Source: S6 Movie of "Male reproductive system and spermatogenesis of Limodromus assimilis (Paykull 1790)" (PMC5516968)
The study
The authors describe the male genital tract, sperm development and sperm bundles of the ground beetle Limodromus assimilis, using dissection, stained sections, and light, super-resolution and scanning electron microscopy. Males were wild-caught in Germany. In a sperm bundle (spermiozeugma) many spermatozoa are attached by their heads to a central rod, and their flagella extend from it.

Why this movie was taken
It is the live recording that accompanies the description of sperm bundle structure. Bundles were obtained by scratching out the seminal vesicle, where they are stored, in Ringer's solution. There is a single panel, with no stain or fluorescent marker mentioned. The imaging mode is not stated for this movie; a still of a bundle in the paper is darkfield. The recording is said to be in real time and to last 28 s (about 30 frames per s in the file, roughly half of them distinct). No scale bar or clock is visible; the paper gives a mean bundle length of about 335 µm. The round blurred bodies and small particles around the bundle are not identified.

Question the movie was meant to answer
Do the flagella of an isolated sperm bundle move, in what manner, and does the bundle as a whole change shape or position?

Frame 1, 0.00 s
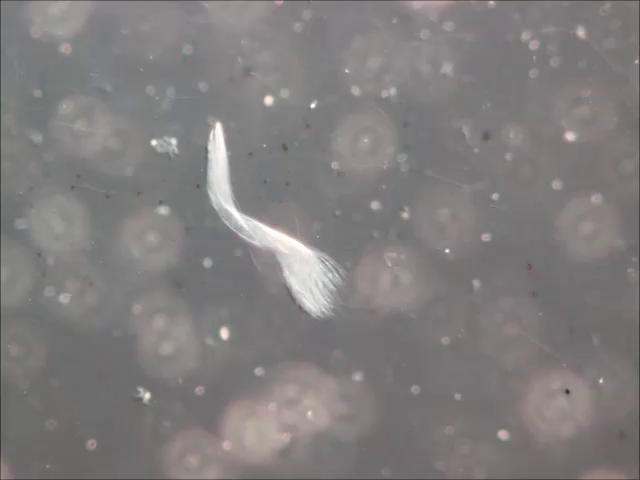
This is a spermiozeugma, a team of sperm cells that the male builds and stores in his seminal vesicle before mating. The sperm heads are anchored to a shared extracellular rod and their flagella trail from it, so the heads cannot swim apart while attached and any propulsion must be pooled. In insect sperm generally, dynein motors slide the axonemal microtubules using ATP, and the sliding bends the flagellum into travelling waves. Closely packed flagella can fall into step through contact and the fluid between them. What conjugation gains the sperm, perhaps thrust or protection in the female tract, is still debated (PMC3316625). Here the bundle is in Ringer's solution, without female secretions, so the test is whether its flagella beat on their own, how, and whether that moves or reshapes the whole bundle.

The bundle is intact: it tapers to a narrow end, probably where the rod and heads lie. A slender side strand is set off there by a narrow cleft, but it cannot be assigned to rod, heads or flagella. Behind it, the flagella run in parallel as a compact sheaf, then splay into separate filaments at the free end. They share two opposite bends, so neighbours are mechanically aligned. That S-shape could be a shared wave or a passive bend from dissection; one frame cannot show whether they are beating.

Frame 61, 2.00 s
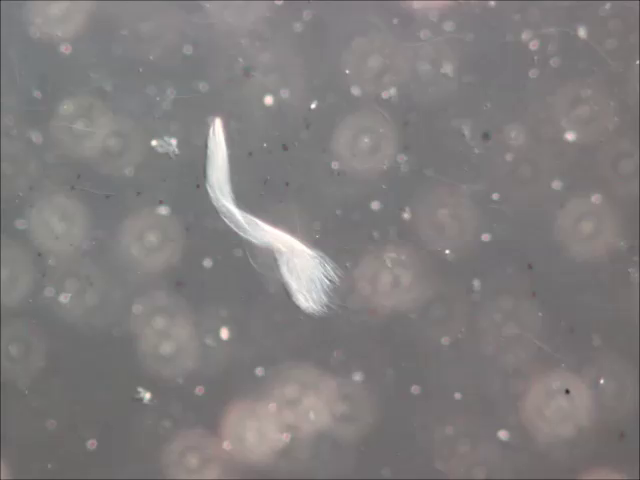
The bundle is making slow headway, narrow end first, and its flagella are visibly active in plain Ringer's solution. The tapered end edges forward by 1 to 2% of the bundle's length over 2 s, with the middle and splayed end drawn along behind it, while nearby particles stay in place, which argues against stage movement or bulk drift.

The activity is a fine shimmer. One flank of the sheaf, on the outside of the first bend, ripples from moment to moment by roughly half a micrometre if the bundle is of average size, and the splayed ends flicker too. The opposite flank, equally sharp, is nearly still, so this is not camera or compression noise. Patches more than about 20 µm apart move independently, as expected of many small flagellar bends that are not in step. The ripples change within a few tenths of a second, but true beat frequency cannot be read at about 15 distinct frames per second.

The S-shape persists, so no large wave has swept along the sheaf; its bends are probably a slow or stable curvature of the whole team, possibly part of a helix seen in projection. One loose filament beside the sheaf bows outward more clearly.

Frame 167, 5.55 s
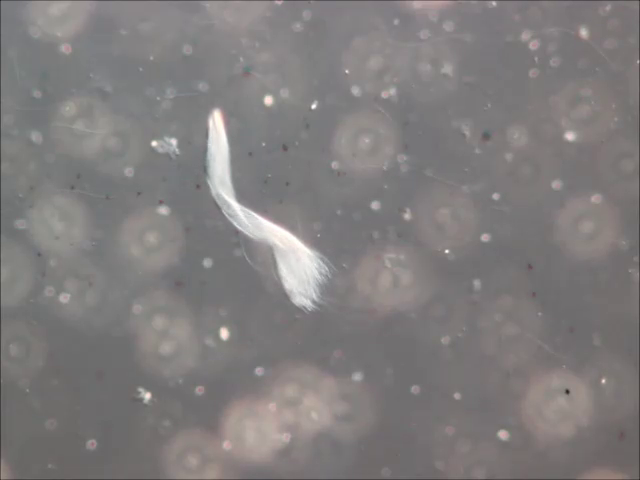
The spermiozeugma keeps advancing at a steady, slow pace. Its tapered end gains another 3 to 4% of the bundle's length in 3.5 s, roughly 3 µm/s if this bundle is of average size, while neighbouring particles hold their places. The outer flank of the first bend and the splayed ends keep rippling finely, so the flagella work without visible pausing.

The bends mostly travel with the team. The first bend moves forward about two-thirds as far as the tapered end, and the second moves less, so the sheaf slips only slowly through them: the straight stretch ahead of the first bend lengthens a little, and the flagellar fan is drawn in toward the second and narrows. The curvature is therefore shifting backward along the bundle, but more slowly than the bundle swims. A slow shared wave could do this, as could a helical bundle turning with considerable slip; this view cannot separate them. Either way the flagella act as one coupled propulsive body, driven by many small, unsynchronised bends.

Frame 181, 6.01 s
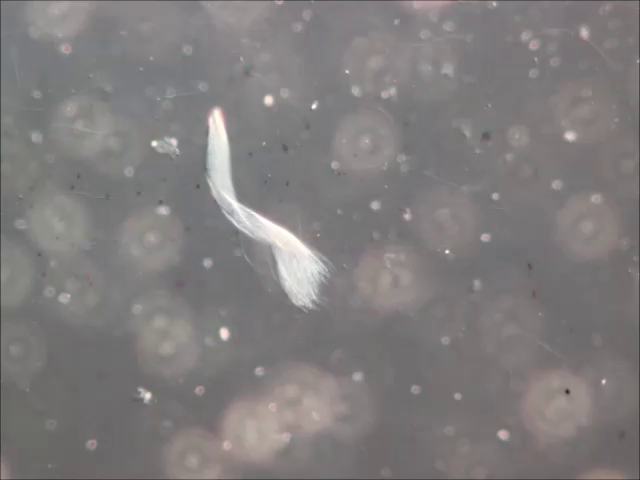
The spermiozeugma holds its posture over this half second while its surface stays busy, which shows how its flagella are working. Its S-shape persists, the fan keeps its outline, and the loose filament beside the sheaf stays bowed. Any advance of the tapered end is at the limit of what can be seen, as expected at about 3 µm/s.

Meanwhile the outer flank of the first bend and the free ends ripple irregularly by a micrometre or less, changing within a few tenths of a second, and the opposite flank stays nearly still. A large beat shared by the whole bundle should have swung both flanks together, so the team has many small, local flagellar bends and no common stroke. The two bends are therefore probably a slowly changing posture.

Between the bends the sheaf narrows and its filaments cross obliquely, like a twisted ribbon. This favours a helical bundle over a flat wave, though rotation itself is not visible.

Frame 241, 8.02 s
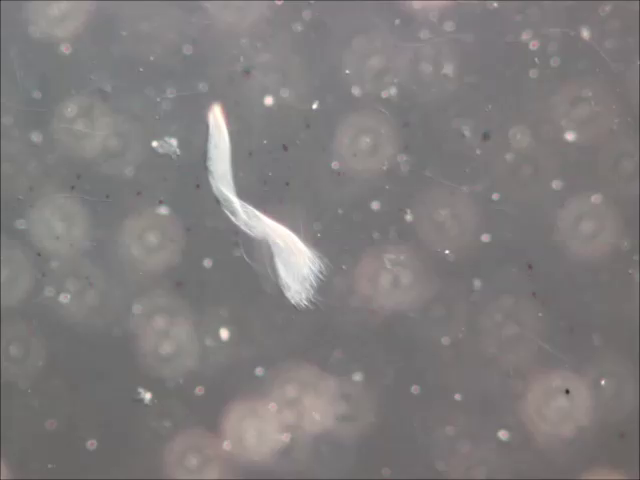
The spermiozeugma keeps swimming at the same slow pace. Its tapered end gains about 2% of the bundle's length in 2 s, again roughly 3 µm/s, and the flagellar fan is drawn after it while neighbouring particles hold still. The flagella work continuously, without bursts or rests: the same flank and the free ends keep shimmering.

The first bend moves forward with the team, nearly keeping pace, while the second advances less. The curvature thus slips backward along the sheaf only slowly, well below the swimming speed. A helical bundle turning like a screw could do this, and the obliquely crossing filaments persist between the bends, but no strand can be followed around the axis. Alternatively, the small flagellar bends may push a flexible sheaf roughly along its own length, carrying much of its shape with it. In viscous fluid, sliding lengthwise meets less drag than moving sideways.

The loose filament stays bowed without a resolved beat of its own, unlike the rippling flank of the sheaf.

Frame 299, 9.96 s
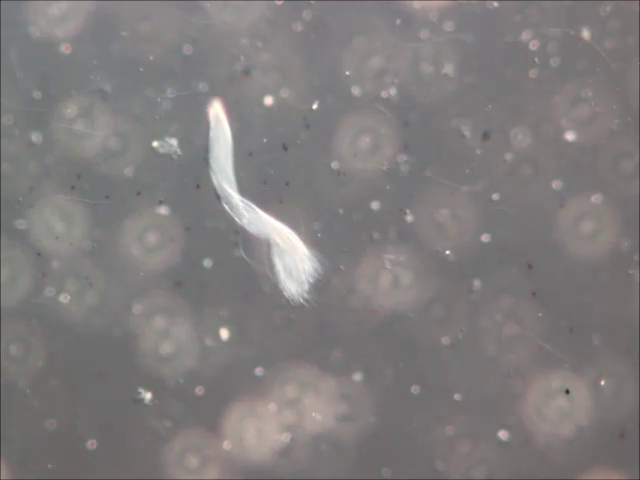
The spermiozeugma continues its slow, even advance, gaining about another 2% of its length in 2 s while neighbouring particles hold their places. Its flagella still generate thrust almost 10 s into the recording, and the fine rippling of the outer flank continues with no visible burst or rest.

The rear of the team is being drawn into the second bend: the flagellar fan shortens and narrows slightly, and its free ends point more steeply backward. The first bend, with its obliquely crossing filaments, moves forward at well over half the swimming speed, so twist and curvature are largely carried along together and lag only slightly.

The leading end is also leaving the plane of the rest. Its tip has been growing softer for some seconds while stationary particles and the middle of the sheaf stay sharp, and it has begun to lean slightly to one side. The curve is therefore three-dimensional, as a helical team would be, although no single strand can be traced around the axis.

The loose filament remains bowed, again without a resolvable beat of its own.

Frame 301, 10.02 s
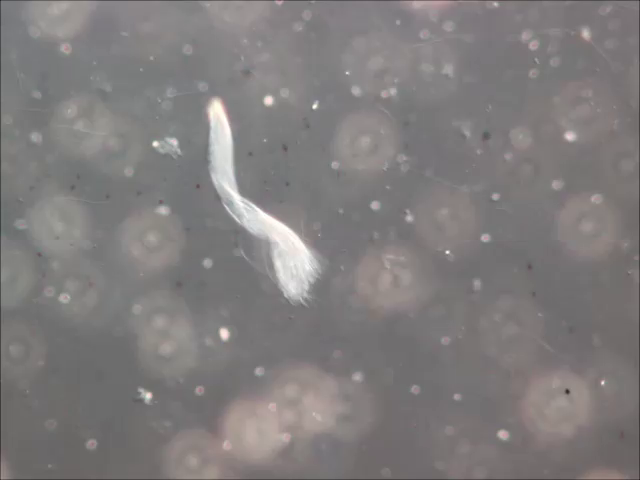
The spermiozeugma does not visibly change over this 0.06 s, as expected for a team advancing at about 3 µm/s: it would move only about 0.2 µm, too little to see here. Both bends, the crossed filaments between them and the outline of the flagellar fan hold their positions, and the loose filament stays bowed.

This short interval fits the absence of a large, fast beat shared by the whole sheaf, which should have shifted the bends or swung the free tips. It is too short to show the small ripples that run over the outer flank, which need a few tenths of a second to develop. The picture remains slow collective curvature with small flagellar bends at its surface. Slight differences in fine filament texture here are no larger than image-compression changes, so they are not evidence of individual beats.

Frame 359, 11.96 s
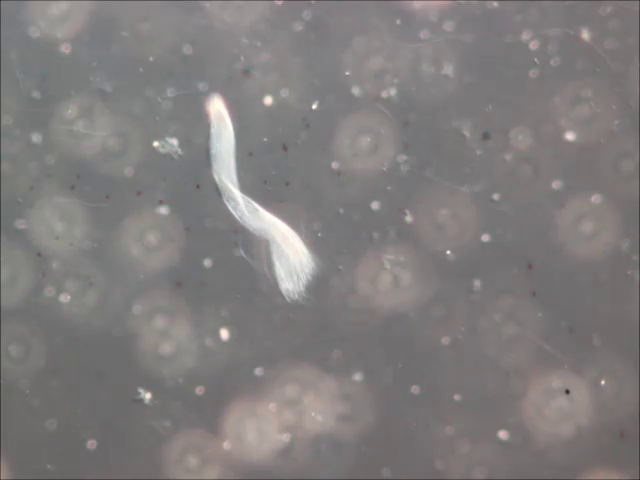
The spermiozeugma keeps its slow forward drive, and its tapered end gains about another 2% of its length in 2 s, still near 3 µm/s for an average-sized bundle. The advance is gradual, neighbouring particles stay in place, and one flank keeps rippling, so the flagella still work without long bursts or rests. The flagellar fan follows, narrowing slightly as it is drawn in at the second bend, which itself barely moves.

The first bend moves forward almost as fast as the team. There the front stretch gradually comes to cross the middle stretch along a sharper oblique edge, with crossed filaments more distinct behind it. A flattened, twisted sheaf turning slowly about its axis could produce this.

The tip is now clearly blurred while particles nearby and the crossing behind it are sharp, so the leading end itself has moved out of the plane of focus, up or down, as it leans further sideways. This supports a three-dimensional curve. The loose filament stays bowed, without a resolvable beat.

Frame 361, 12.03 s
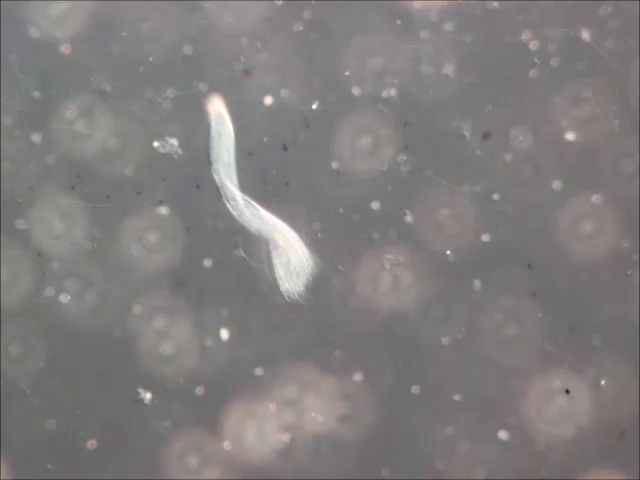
The spermiozeugma does not visibly move or change shape over this 0.07 s, as expected for a team swimming at about 3 µm/s. Both bends, the flagellar fan and the bowed loose filament keep their positions, so there is again no sign of a large, fast beat shared by the whole sheaf. Two such brief intervals could still miss an occasional stroke, but they fit continuous slow propulsion.

The front stretch still crosses the middle stretch at the first bend, which supports a real overlap or twist in the sheaf. The crossing edge and individual filaments look softer now, but image compression has blurred fine detail across the whole field, so this is not evidence that the flagella have rearranged. It also means that the sharpening of this edge in my last note is weak evidence for rotation; the lasting position of the crossing is the safer observation.

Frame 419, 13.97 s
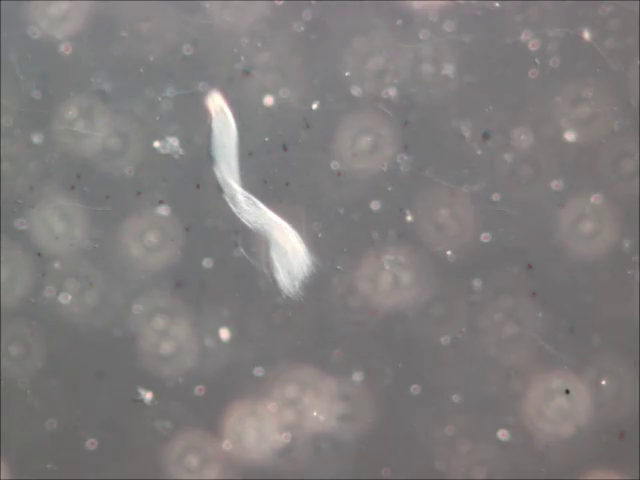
The spermiozeugma keeps swimming slowly, its tapered end gaining roughly another 2% of the bundle's length while the flagellar fan is drawn in behind and neighbouring particles stay put. One flank of the sheaf still ripples, so its flagella are still active almost 14 s into the recording.

The front of the team keeps bending. Its tapered end now leans by about 20 degrees from its starting direction, a lean that has built up gradually over many seconds, and the stretch behind it bows gently the opposite way and looks slightly broader. The front stretch still overlaps the middle one at the first bend, which continues forward with the team. New curvature is forming near the head end, as a slow wave would require. The broadening also fits a flattened, twisted sheaf rolling to show more of its face, which would favour screw-like motion. The front is tilted out of the focal plane as well, so what is seen is the projection of a three-dimensional bend. The loose filament stays bowed, with no beat resolved.

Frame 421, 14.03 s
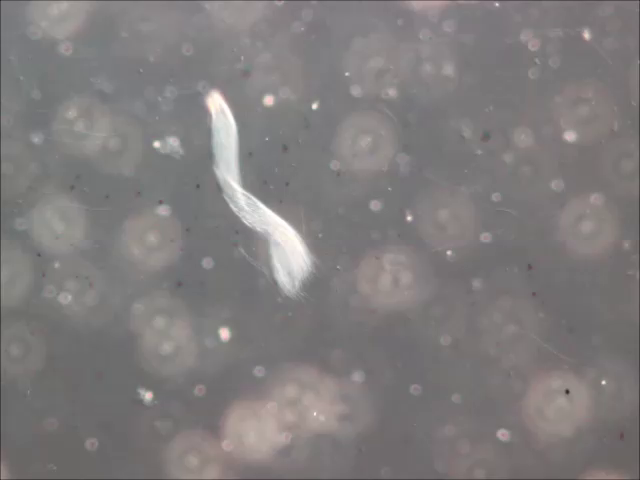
The spermiozeugma holds its position and shape over this 0.06 s, as expected at about 3 µm/s. The leaning tapered end, the gentle bow behind it, the overlap at the first bend and the outline of the flagellar fan all persist. The front curvature is therefore a posture the team holds for at least this long, not a quick flick, which fits slow bending or rolling but cannot separate them.

The free flagellar tips look crisper and the loose filament straighter and more beaded, but detail changes at the same instant across the whole field, including in the stationary particles, so compression is the likelier cause and no beat can be claimed from this pair. The sharper view does show the flagella ending as separate fine tips at the rear. They can bend individually there, but packing does not silence them further forward, since the exposed flank of the middle stretch has rippled at least as much as the fan.

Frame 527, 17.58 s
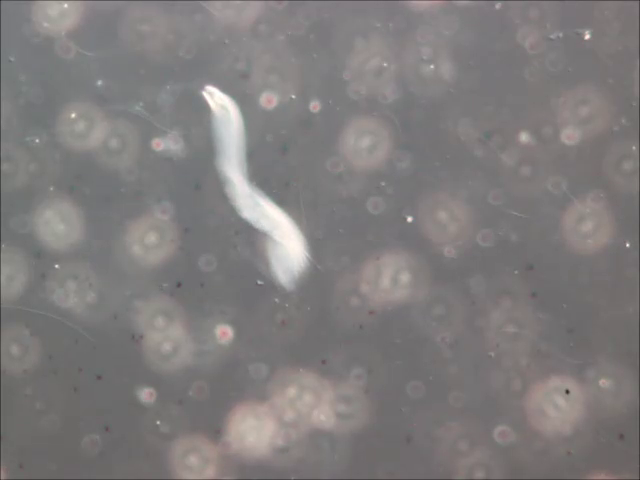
The spermiozeugma keeps swimming at about 3 µm/s, its tapered end gaining about 3% of the bundle's length while the flagellar fan is drawn forward behind it. Its front also bends progressively: the tapered end leans further sideways, and the stretch behind it curves more strongly, so the shallow bend I suspected near the head end is now clear. The first of the older bends moves forward with the team while the second barely moves. New curvature building at the front fits a slow wave or a turning helix.

The focal plane shifts gradually here, blurring particles and sheaf alike, so the loss of crossed filaments and the fading loose filament cannot be read as rearrangement, and blur probably adds to the apparent broadening. The tip, however, sharpens as everything else softens, which confirms that it lies at a different depth from the rest, as in a helical team. The narrow strands set off by a cleft, seen at the tip in the first seconds, become distinct again. They could be the rod or head region, but neither is resolved. The flank beside the fan still ripples despite the blur.

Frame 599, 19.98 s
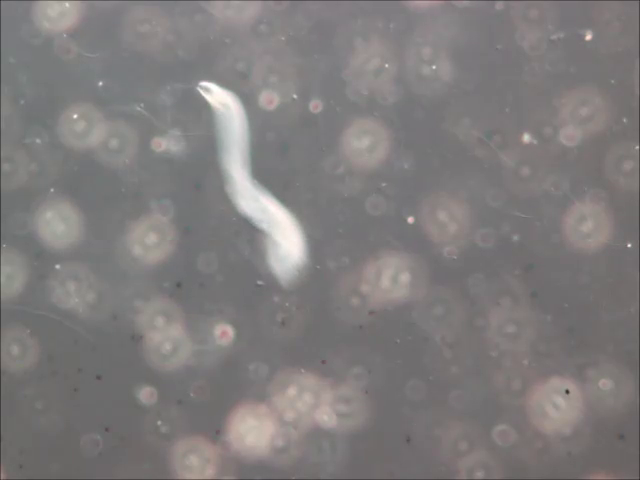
The spermiozeugma keeps swimming and steadily bends its front end. Its tapered end gains about 3% of the bundle's length in 2.4 s, in line with its earlier pace, and heads increasingly to the side toward which it leans. The stretch just behind it bows gradually the opposite way, while the first of the older bends is carried partly forward with the team, the second barely moves, and the flagellar fan draws in slightly.

That sideways shift matters. If the flexible sheaf only followed its front along a fixed path, this stretch should slide lengthwise, but it moves across that path. The team therefore probably makes new curvature near its head end, by a slow collective wave or a turning helix, which weakens the simple path-following explanation. Why the curvature turns over so slowly is unclear; small, unsynchronised flagellar bends may drive it through the coupled sheaf.

The tapered end still shows separate narrow strands. Defocus hides the rear tips and the loose filament, but the flank near the second bend still shows irregular ripples, so flagella in the rear half are still active.

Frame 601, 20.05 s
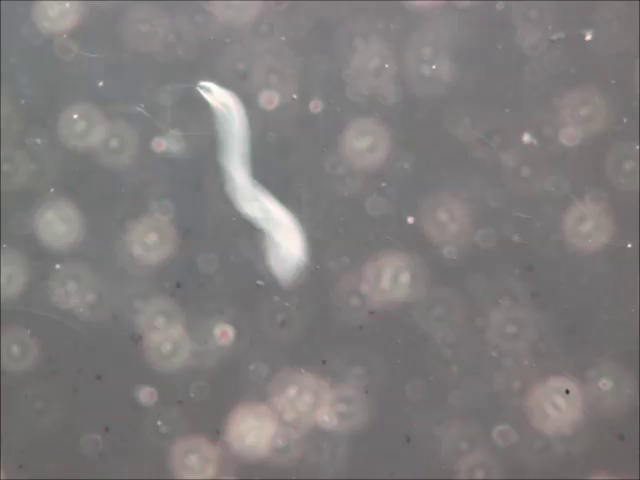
The spermiozeugma does not visibly move or bend over this 0.07 s, as expected for a team advancing at about 3 µm/s. The sideways-leaning tapered end, the bow behind it, both older bends and the blunt outline of the flagellar fan all hold, so the front curvature that built up gradually is again a sustained posture rather than a flick caught in passing. A third brief interval without a whole-bundle stroke fits slow collective bending or turning, powered by the small local ripples that longer intervals show along one flank.

Fine texture changes at once across the field, including in stationary particles, so compression explains the slightly different filament detail. The narrow strands at the tapered end survive that change, which makes them probably real structure, although they still cannot be assigned to rod, heads or flagella. The defocused rear tips remain uninformative about individual beating.

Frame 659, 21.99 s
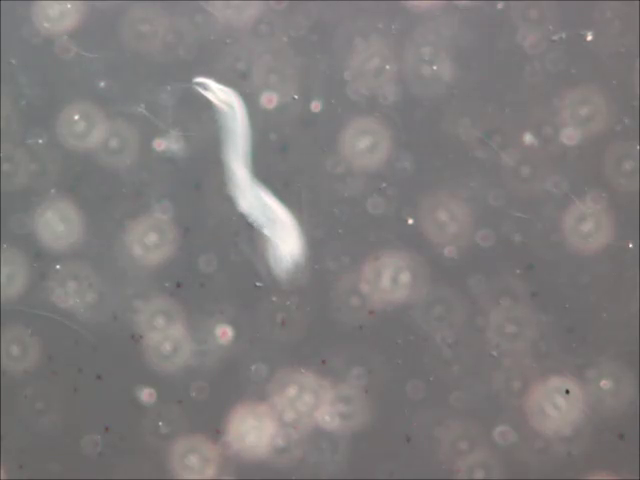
The spermiozeugma keeps swimming and keeps turning at the front. Its tapered end gains roughly another 3% of the bundle's length in about 2 s, gradually and without a stroke or pause, which is nearer 4 to 5 than 3 µm/s for an average-sized bundle. It now points about 50 degrees away from its starting direction. The bow behind it sharpens slightly, the first of the older bends moves partly forward with the team, and the flagellar fan draws in behind. New curvature is still being added near the head end while the older bends slip backward along the sheaf, as a slow collective wave or turning helix would produce.

The tapered end now shows two bright strands with a darker gap between them, and the gap reaches further back than before. Focus does not explain this, because the tip and the stationary particles keep the same sharpness. The strands could be the margins of a flattened sheaf rolling to show the gap, or part of the rod and head region. The rear flagellar tips are too blurred to show individual beats, but the flank beside them still ripples.

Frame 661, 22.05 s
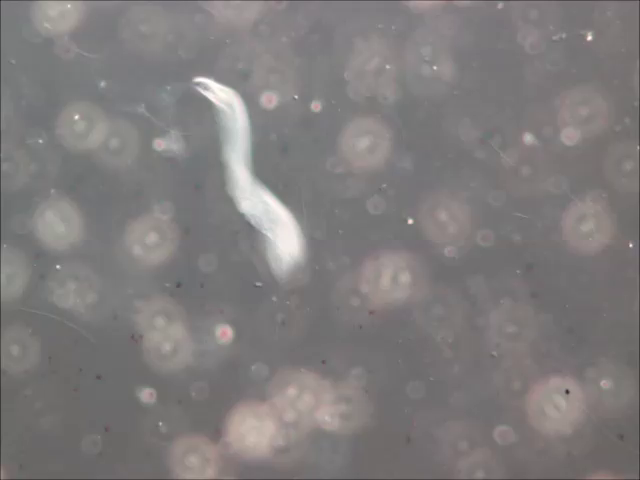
The spermiozeugma does not visibly swim or bend over this 0.06 s, as expected at a few micrometres per second. The sideways-pointing tapered end, the bow behind it, both older bends and the end of the flagellar fan all hold their places. The curvature built at the front is again a sustained posture, and this fourth brief interval also shows no fast stroke shared by the whole team. The flagellar activity seen so far is small and local, and too slow to show in one such step.

The paired strands at the tapered end and the gap between them persist while compression detail refreshes across the whole field, so they are probably real structure, though still not assignable to rod, heads or sheaf margins. At the second bend, fine lengthwise filaments look crisper for the same reason, beside a fainter, blurred part of the fan. That contrast suggests that the rear flagella lie at several depths, which fits a helical or twisted team but does not show it turning.

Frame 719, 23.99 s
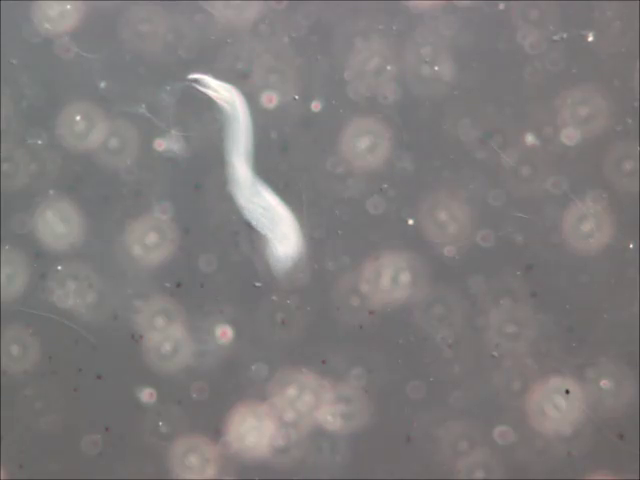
The spermiozeugma keeps swimming, its tapered end gaining nearly 3% of the bundle's length in 2 s, about 4 to 5 µm/s for an average-sized bundle, while the flagellar fan is drawn in behind. Three alternating bends now span the team. The bend near the head end behaves like the older ones: it moves forward, but less than the tip, so the sheaf slips slowly through it, and the stretch just behind it still shifts slightly sideways. Curvature thus arises near the head end and passes rearward along the team. A slow collective wave or a turning helix remains possible, since no strand can be followed around the axis.

The paired strands at the tapered end extend further, and the gap between them lengthens gradually into an open fork, with the two arms keeping about the same separation. The team is therefore more likely rolling to show the gap than splitting. Behind the first bend the sheaf also broadens at unchanged focus, as a flattened sheaf rolling to show its face would. The broadened flank keeps rippling. The strands still cannot be assigned to rod, heads or sheaf margins.

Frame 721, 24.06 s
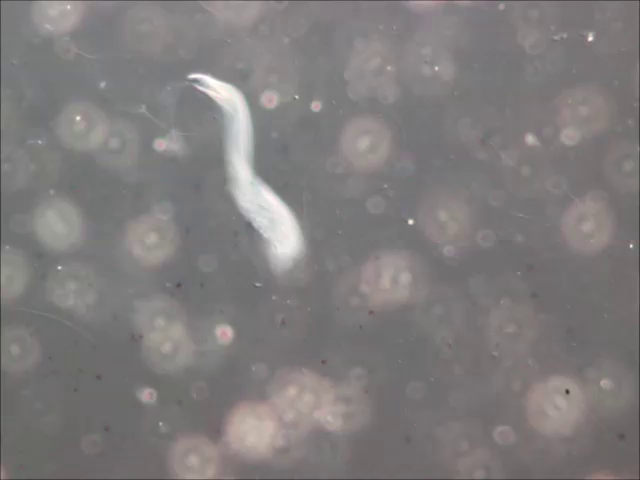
The spermiozeugma does not visibly swim or bend over this 0.07 s, as expected at 4 to 5 µm/s, which would carry it only about 0.3 µm. All three bends and the blunt end of the flagellar fan hold their places, so the newest bend near the head end is, like the older ones, a sustained curvature of the team and not a stroke caught in passing.

The fork at the tapered end is equally still. Two flagellar bundles beating independently at several cycles per second would probably have changed its gap or swung one arm, so the fork more likely reflects a slow roll or gradual parting of the sheaf's margins, or a stiffer rod and head region. It also survives a refresh of compression detail across the whole field, which supports it as real structure. The altered filament texture toward the rear comes with that refresh, so in this pair it says nothing about individual flagellar beats.

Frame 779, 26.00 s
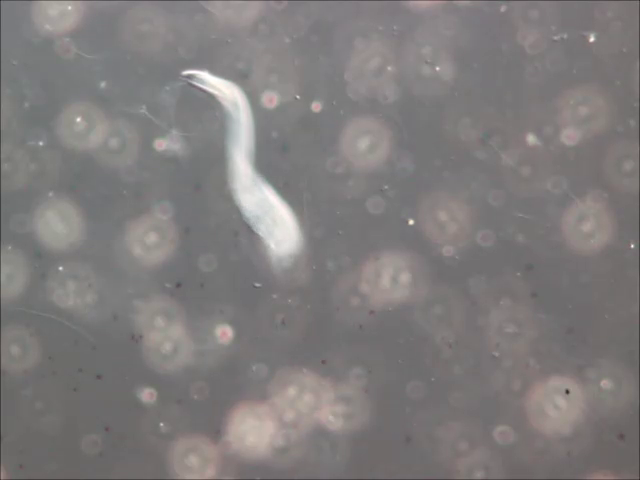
The spermiozeugma keeps swimming narrow end first, gradually and without a visible stroke or pause, while neighbouring particles hold still. Its tapered end gains nearly 3% of the bundle's length in about 2 s, again about 4 to 5 µm/s for an average-sized bundle, and the blurred rear is drawn in by a similar amount, so the whole team is moving and not just its hooked end straightening. The bends move forward less than the tip, so the sheaf slips through them, which still fits a slow rearward wave or a turning helix. One flank near the second bend keeps rippling in small, irregular patches.

The fork at the tapered end changes steadily: both arms reach further forward and keep about the same separation, while the dark gap between them becomes fainter toward the tip. That weakens progressive parting of the strands and modestly favours a slow roll or bend of the front, seen in projection. Still, no strand can be followed around the axis, and the smoother rear texture may reflect compression.

